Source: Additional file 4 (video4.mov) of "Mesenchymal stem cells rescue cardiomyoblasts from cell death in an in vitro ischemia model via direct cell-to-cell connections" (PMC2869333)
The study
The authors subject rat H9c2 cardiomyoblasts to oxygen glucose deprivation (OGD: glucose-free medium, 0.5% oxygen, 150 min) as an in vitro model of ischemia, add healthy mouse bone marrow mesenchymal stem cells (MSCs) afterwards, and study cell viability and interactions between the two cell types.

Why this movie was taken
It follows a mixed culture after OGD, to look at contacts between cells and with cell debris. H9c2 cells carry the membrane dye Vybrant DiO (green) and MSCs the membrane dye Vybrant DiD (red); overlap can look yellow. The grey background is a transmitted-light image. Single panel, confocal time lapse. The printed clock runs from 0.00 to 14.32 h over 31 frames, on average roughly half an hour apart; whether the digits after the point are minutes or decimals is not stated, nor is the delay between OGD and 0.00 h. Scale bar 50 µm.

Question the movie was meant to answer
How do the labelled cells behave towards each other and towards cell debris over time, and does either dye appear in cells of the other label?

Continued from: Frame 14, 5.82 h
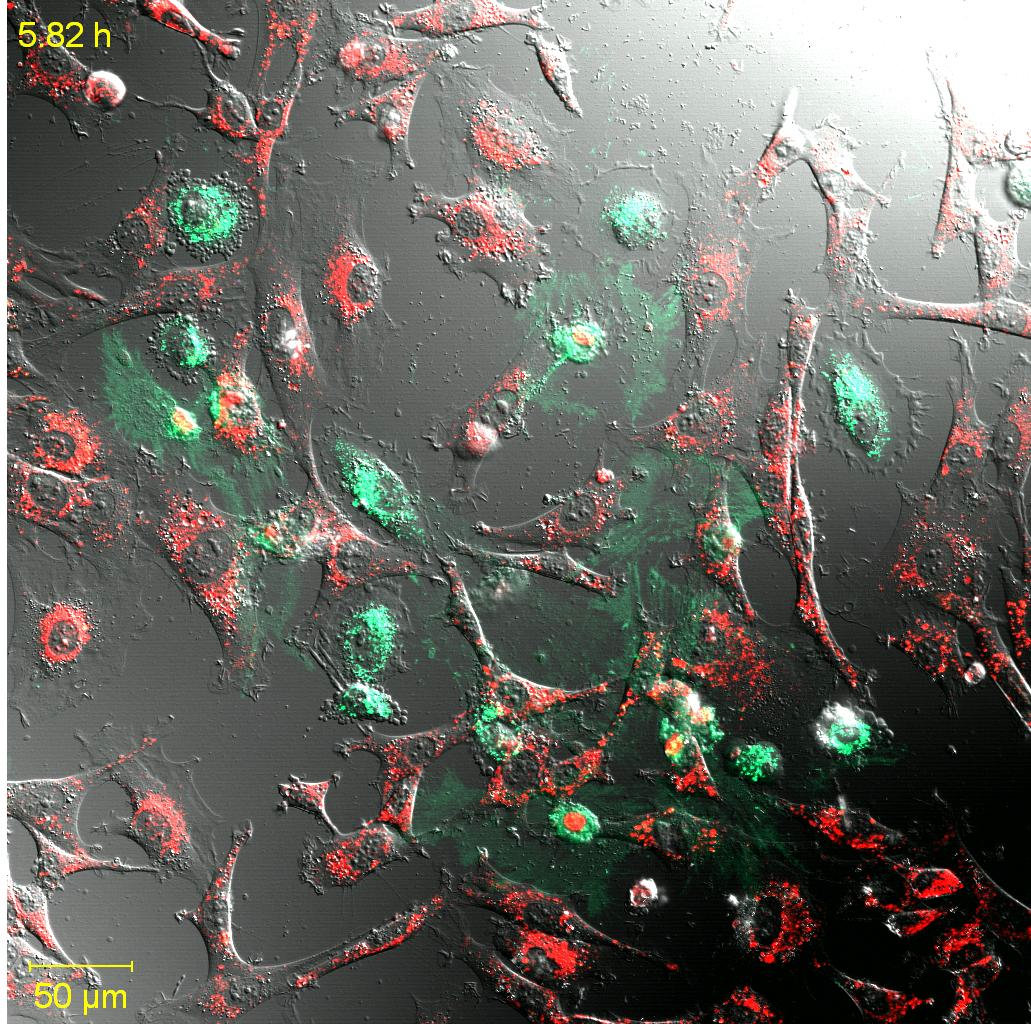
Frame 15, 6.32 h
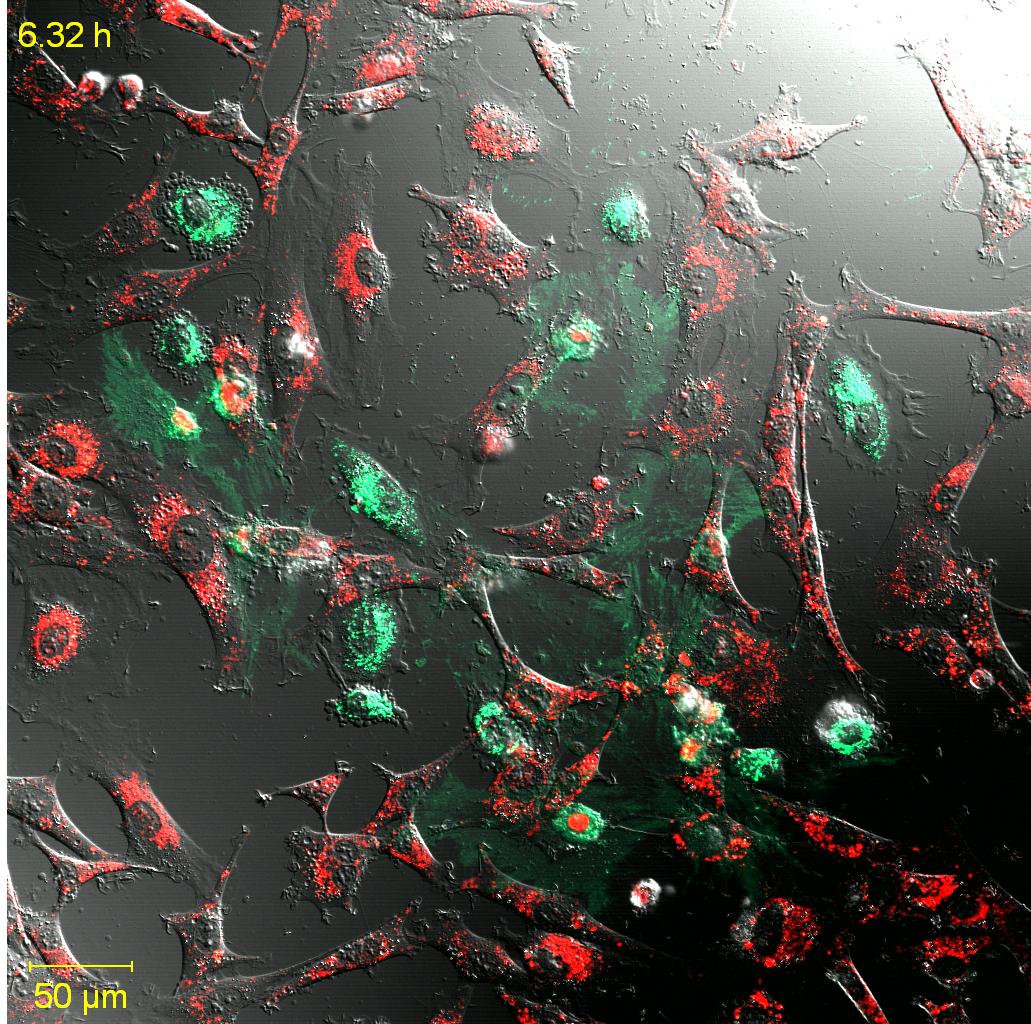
The upper-left round MSC has divided, confirming that it was in mitosis: two small round daughters now lie side by side, so MSCs are still proliferating among the remains.

The H9c2 cell with two DiO masses visibly parts. A gap of about 8 µm without DiO now separates them, and the lower mass has its own beaded margin, so each looks like a bounded, living cell or cell part rather than spilled contents.

MSC traction continues. In the group above that cell, an MSC has stretched out, and the DiO fragment attached to it has shifted about 12 µm toward a neighbouring MSC, as expected for debris dragged by contracting or crawling cells. The MSC with DiO material inside its outline has narrowed and shifted slightly, yet the material stays over its body. This favours engulfment or firm attachment, although only depth information could separate them. The remnant core on the lower-central H9c2 cell has slid to that cell's edge against an MSC, as loose debris would.

An upper spread H9c2 cell has become narrower and its broad margin is hard to trace, possibly an early collapse. The other spread H9c2 cells persist without clear DiD, and the collapsed cell stays compact.

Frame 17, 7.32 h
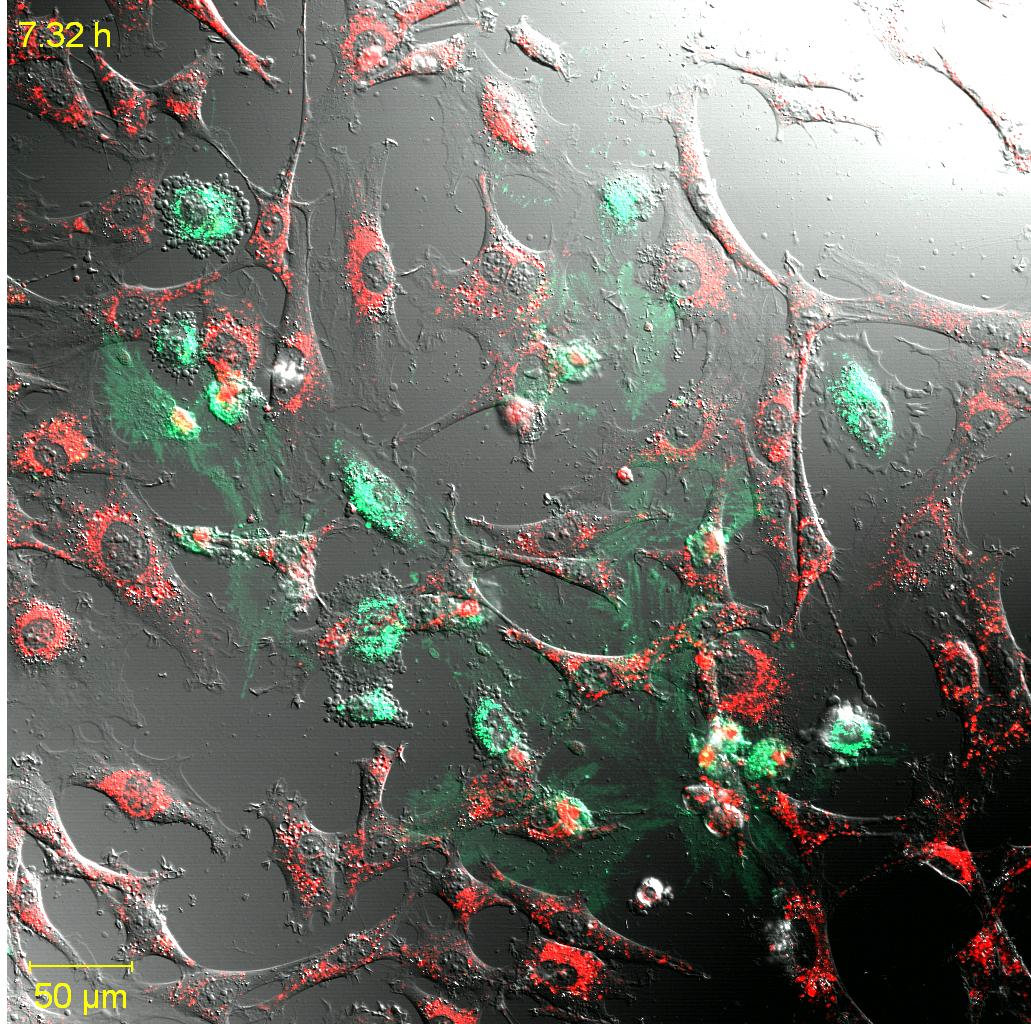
Another MSC divides directly against the remains, so debris contact has not stopped proliferation. The MSC below the lowest clump was spread at 6.32 h, spherical by 6.82 h and is now a close pair of rounded bodies, probably daughters. The upper-left daughters have respread.

The two DiO masses of the parting H9c2 cell are now about 13 µm apart, each with a beaded margin. An MSC has laid a DiD-bearing process over the upper one since 6.82 h, so the red-channel signal there needs no transfer.

A second MSC, whose long process had reached the rounded DiO cell at the right of the clump, has pulled its body back, leaving a beaded strand about 65 µm long. This is probably a retraction fibre drawn from an existing contact; it resembles a nanotube, but no dye passage is evident.

One MSC now overlaps the lowest, formerly round remnant, whose red-channel core looks distorted, and the DiO fragment above the parting H9c2 cell has been dragged another 20 µm or so. The collapsed H9c2 cell gains a red-channel patch at its edge, which could be MSC material or nonspecific dying-cell signal.

The upper H9c2 cell's DiO has broadened again, weakening my suggestion of early collapse.

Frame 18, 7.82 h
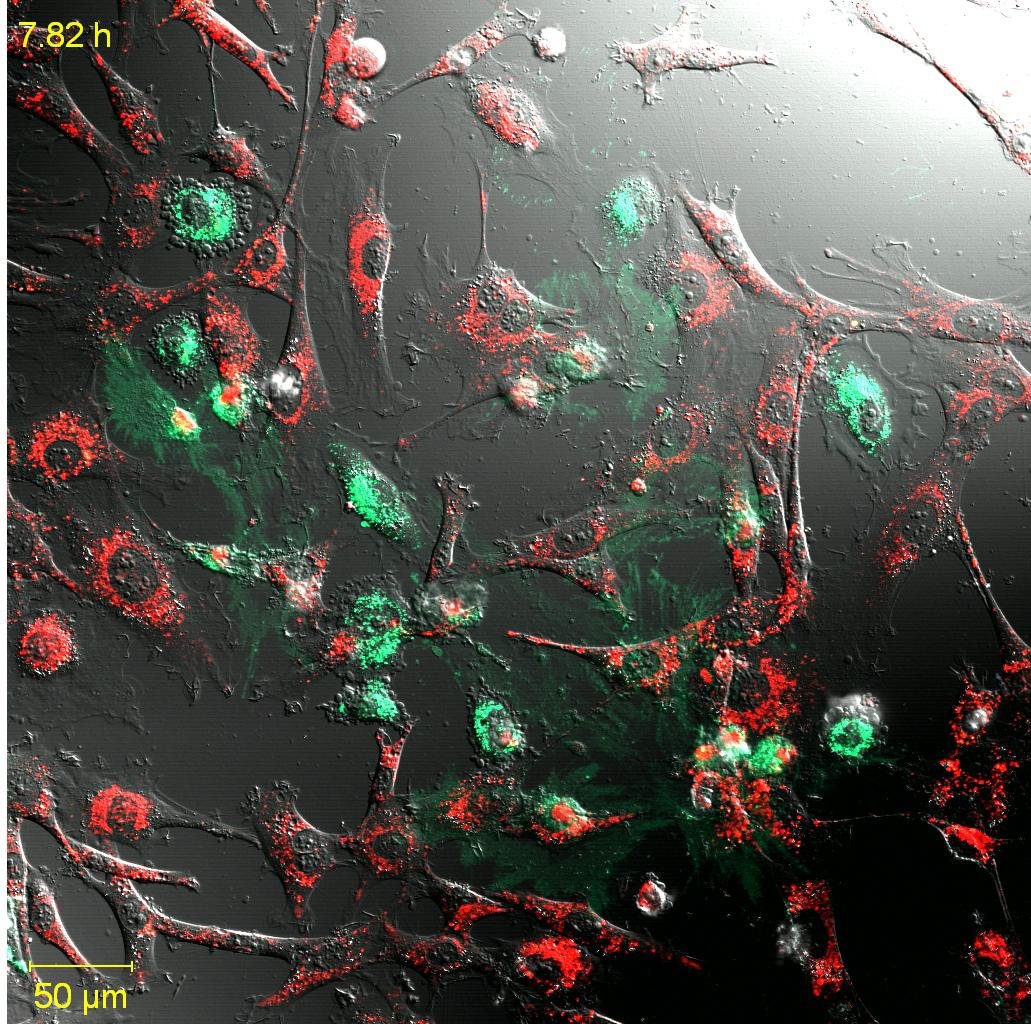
MSCs keep pulling remains along while their own long links come and go. The beaded strand to the rounded DiO cell is gone, supporting a short-lived retraction fibre. A thinner link has formed below the clump, where an MSC has contracted away from a neighbour. Beneath the clump, DiD-bearing cytoplasm has spread out, probably partly a respreading daughter, though one rounded body remains.

On the MSC at the right of the central remnants, the DiO body has moved about 15 µm with the cell and lengthened along it. Such co-movement fits engulfment or firm adhesion.

The rounded DiO cell beside the clump keeps a stable DiO ring and beaded margin. The pale body resting against it is not a new bulge: one has been there since the start, and it showed some red-channel specks between 2.82 and 5.32 h, so it may be a loosely attached rounded cell lying above the focal plane.

The remnant core that MSCs brought to the lower-central H9c2 cell at 5.32 h has slipped back inside that cell's outline, still intact and mobile, which favours debris over taken-up dye. The two masses of the parting H9c2 cell draw closer again.

At the top, two MSCs have rounded, perhaps for mitosis.

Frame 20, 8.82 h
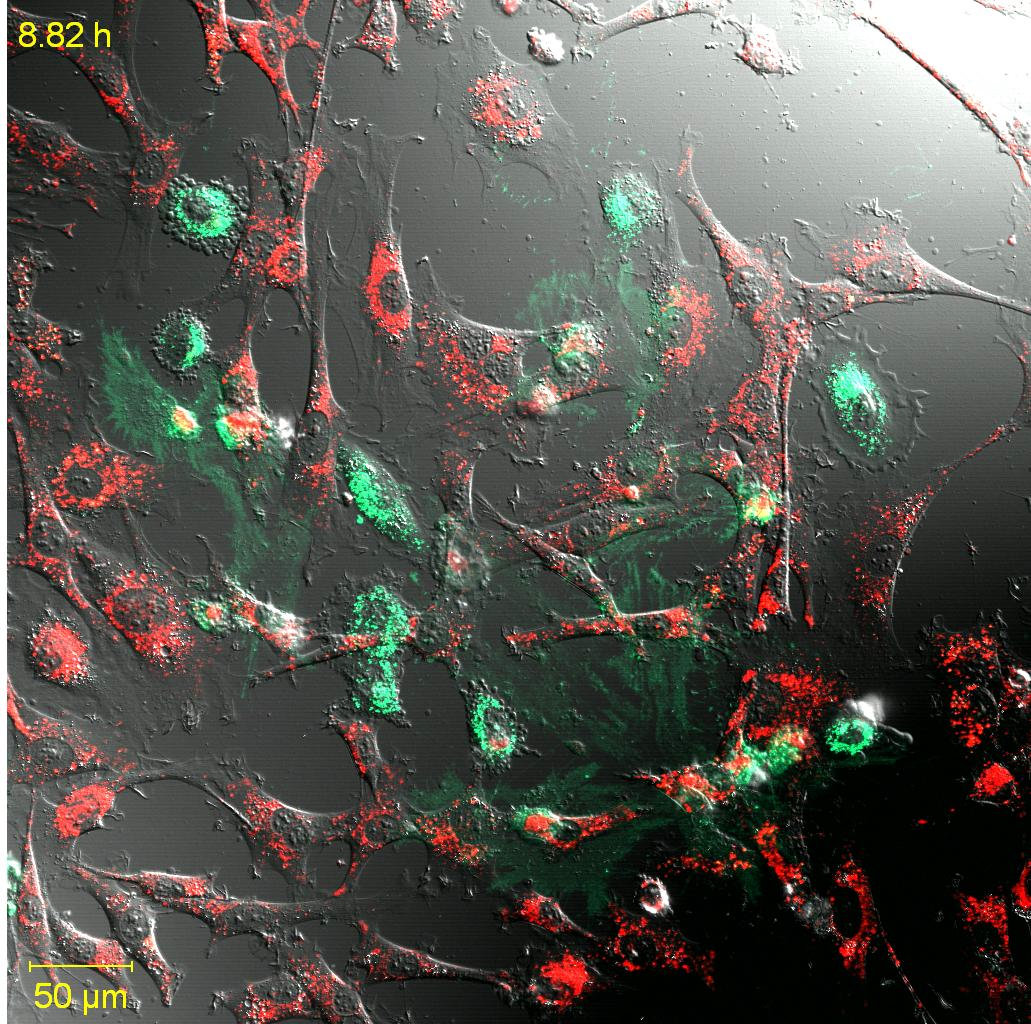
The parted H9c2 masses come back together: the gap of about 13 µm seen at 7.32 h closes by 8.32 h, and the DiO now forms one granular column. Such reversible parting does not suit permanent fragmentation. It fits two cells, or two halves of a binucleate cell, that move apart and touch again. An MSC process still crosses the upper part, so their overlap needs no transfer.

Elsewhere, MSC traction keeps remodelling remains. Beside the large spread MSCs, a drawn-out DiO fragment shortens to a compact ball and moves about 25 µm. The DiO material stretched along the MSC right of the central remnants also becomes compact, so its elongation was reversible. In contrast, neighbouring MSCs flatten the lower clump into a band, which draws the collapsed H9c2 cell along with it, and the thin link below has disappeared.

The red-channel patch on the lower-central H9c2 cell persists without an adjoining MSC body, as expected of a remnant core left stuck to the cell. The top rounded MSCs became a cluster of round bodies, then gave way to spread cells, probably after division.

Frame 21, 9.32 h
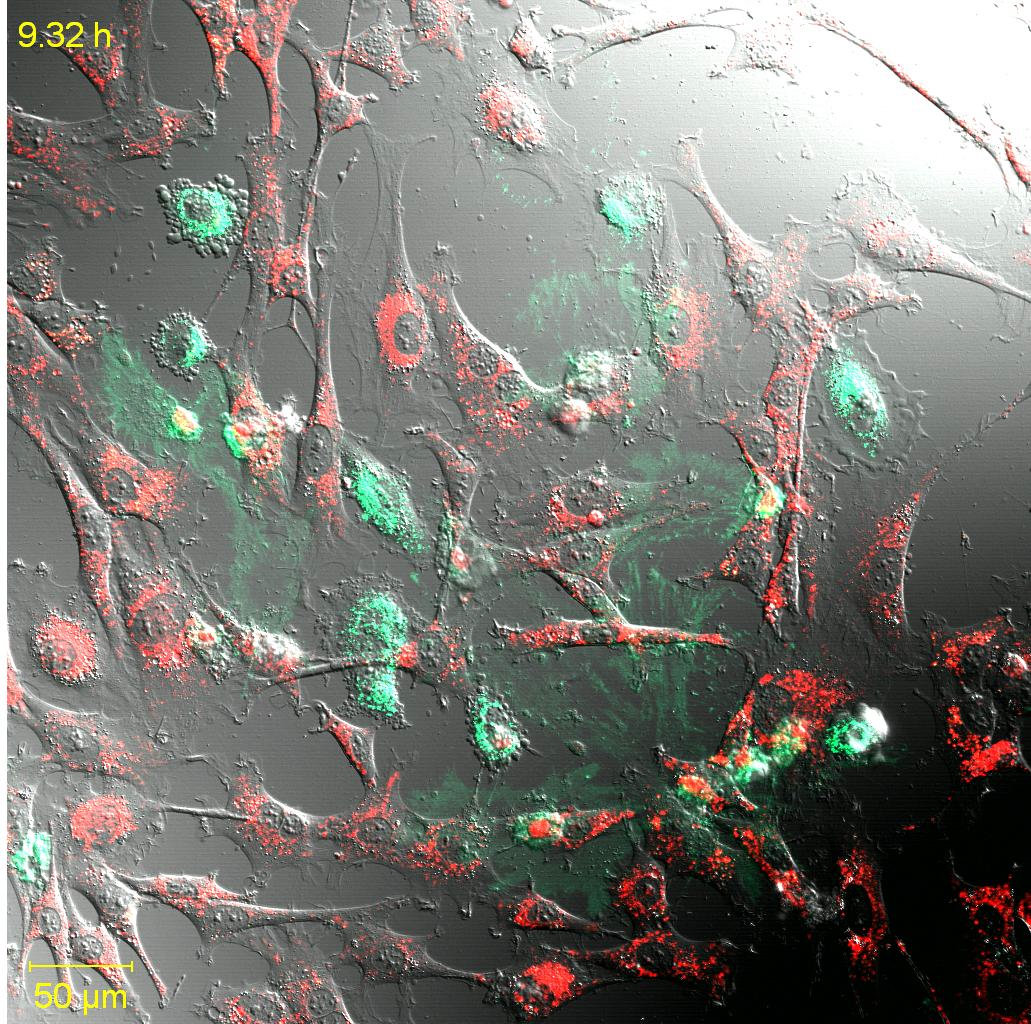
MSCs complete another round of respreading while still pulling on remains. Below the lowest remnant, the MSC that had stayed round since 2.82 h is gone, and a flattened MSC with a clear nucleus and perinuclear DiD occupies its place. It has probably respread after some six hours, which argues against death, since a dying cell would not rebuild adhesions; a neighbour moving over the spot cannot be excluded. At the top, another rounded cell has also flattened.

In the upper-central group, the remnant and the small DiD-bearing body beside it shift together by about 15 µm, as expected if both are tethered to the MSCs touching them. The neighbouring MSC now shows some DiO over its nuclear region, possibly gathered sheet or simple superposition.

The collapsed H9c2 cell, pressed against MSCs in the lower clump, now has red-channel signal over more than a third of its area. It may be taking up dye, or MSC membrane may cover it. The rounded DiO cell keeps its ring beside the pale rounded body and has not lysed. The upper-left H9c2 cell carries larger peripheral vesicles or blebs, perhaps a stress response. The debris on the lower-central H9c2 cell persists; the other spread H9c2 cells gain no clear DiD.

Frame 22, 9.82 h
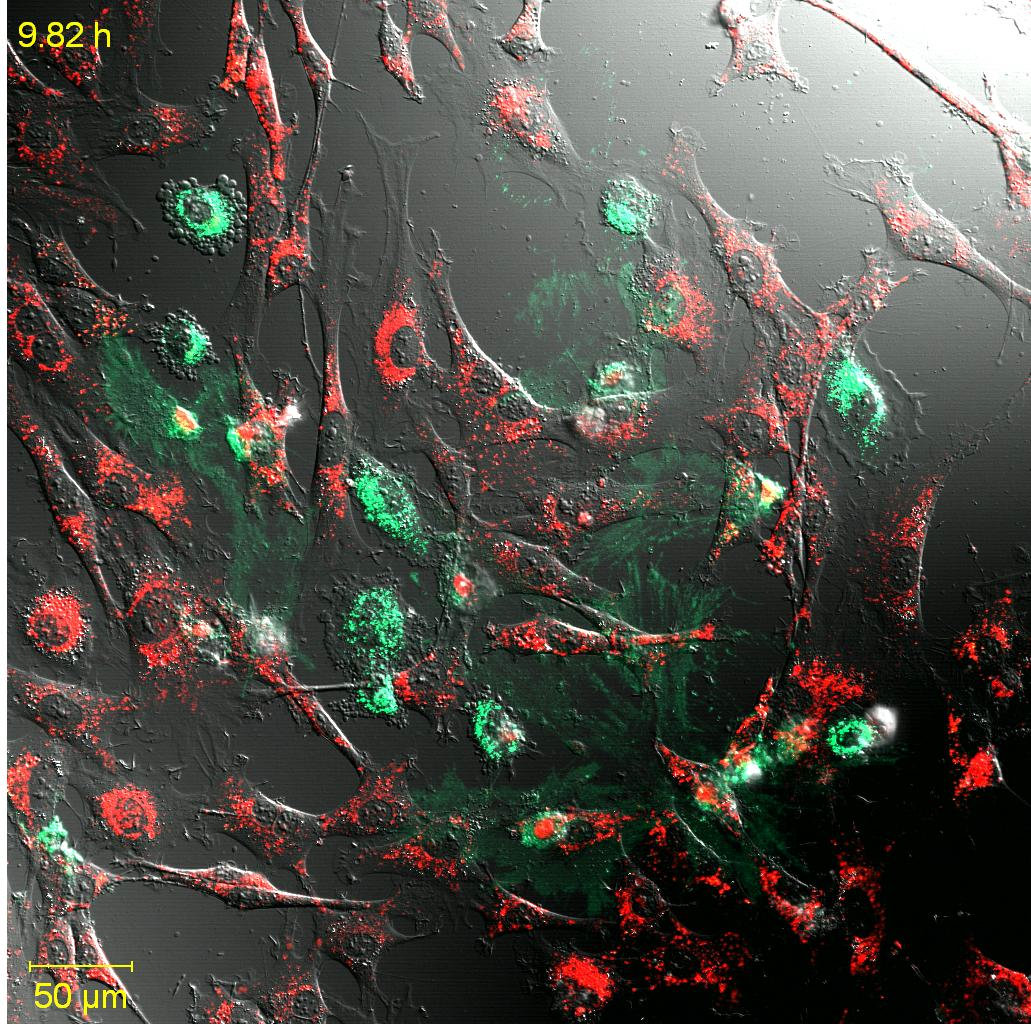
MSCs build a new contact while remains and stressed H9c2 cells change shape around them. A process from the central-right MSC group, which ended short of the lower clump, now reaches down to an MSC beside it as a thin, DiD-carrying strand. Because it extends across open substrate, it is probably a protrusion rather than a retraction fibre, but no dye exchange is shown.

An MSC at the clump has narrowed into a pointed shape with the DiO-edged core still over its body, consistent with firm attachment or uptake. The upper-central remnant and its DiD-bearing partner again shift together, by about 10 µm, as expected under continued traction.

The pale body against the rounded DiO cell is now a distinct sphere beside a compact ring of DiO, so the two are probably separate cells, and the H9c2 cell still retains its granules. The two rejoined H9c2 masses narrow between them again, near a crossing MSC process, so their contact remains unstable. The debris core on the lower-central H9c2 cell persists, and the collapsed H9c2 cell keeps its mixed DiO and red-channel signal.

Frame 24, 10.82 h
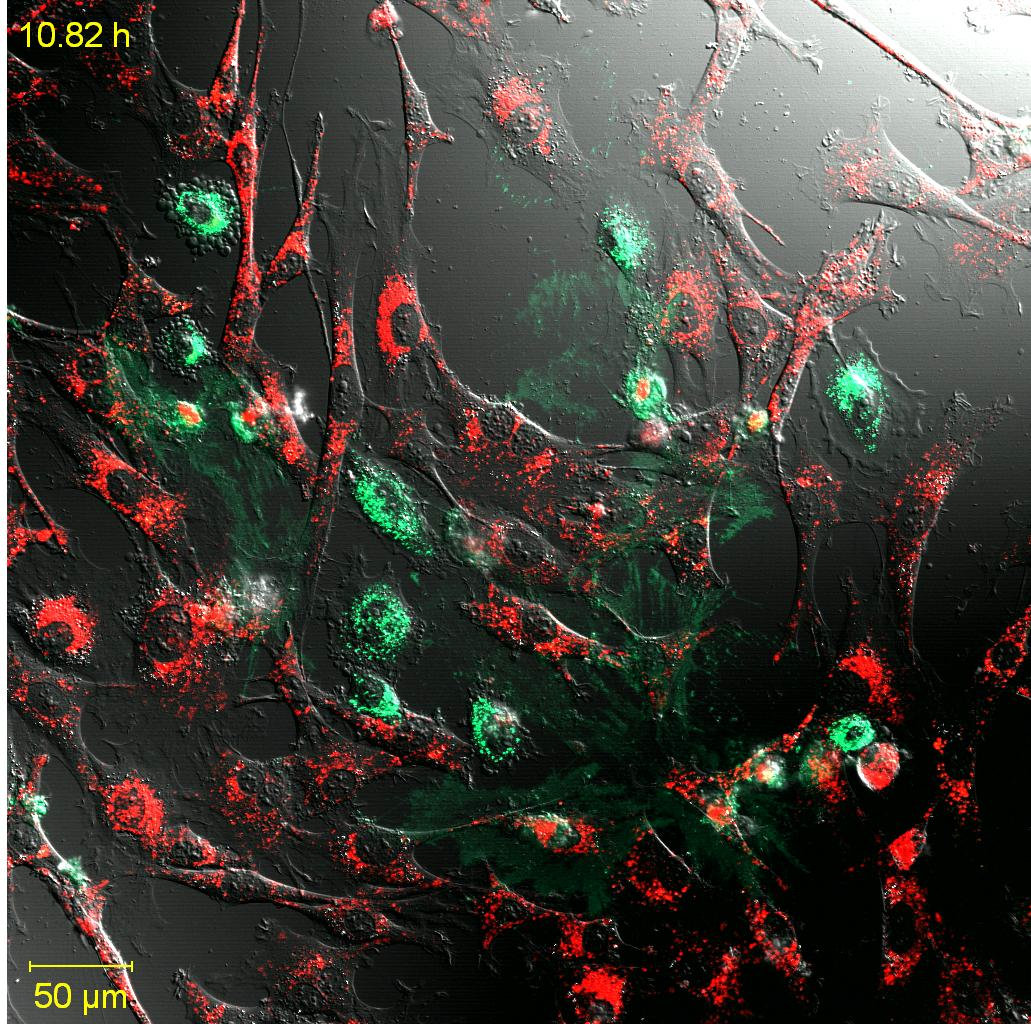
The two H9c2 masses part for a second time: still joined by DiO at 10.32 h, they are now about 7 µm apart, the lower one against a spindle-shaped MSC and curved around its own cleared oval. A second separation after rejoining, with both margins intact, favours two adjoining cells or a binucleate cell pulling apart over fragmentation. MSC pull may help; no mitotic rounding was seen.

The pale sphere beside the rounded DiO cell comes into focus, about 20 µm across and filled with granular DiD, while the DiO ring persists. It is therefore probably a rounded MSC that had been perched on or against the H9c2 cell out of focus, and now settles onto the substrate. Long contact has left no evident DiD in that H9c2 cell.

The collapsed H9c2 cell is different: red-channel signal now covers about half of this dying body, so it resembles the red-cored remnants present at the start. MSC traction continues. The long strand to the lower clump had parted by 10.32 h, so that contact was transient, and the DiO body on the central-right MSC has been carried over 30 µm upward.

The patch on the lower-central H9c2 cell is mostly a grainy raised body with weaker red-channel signal, as expected of attached debris.

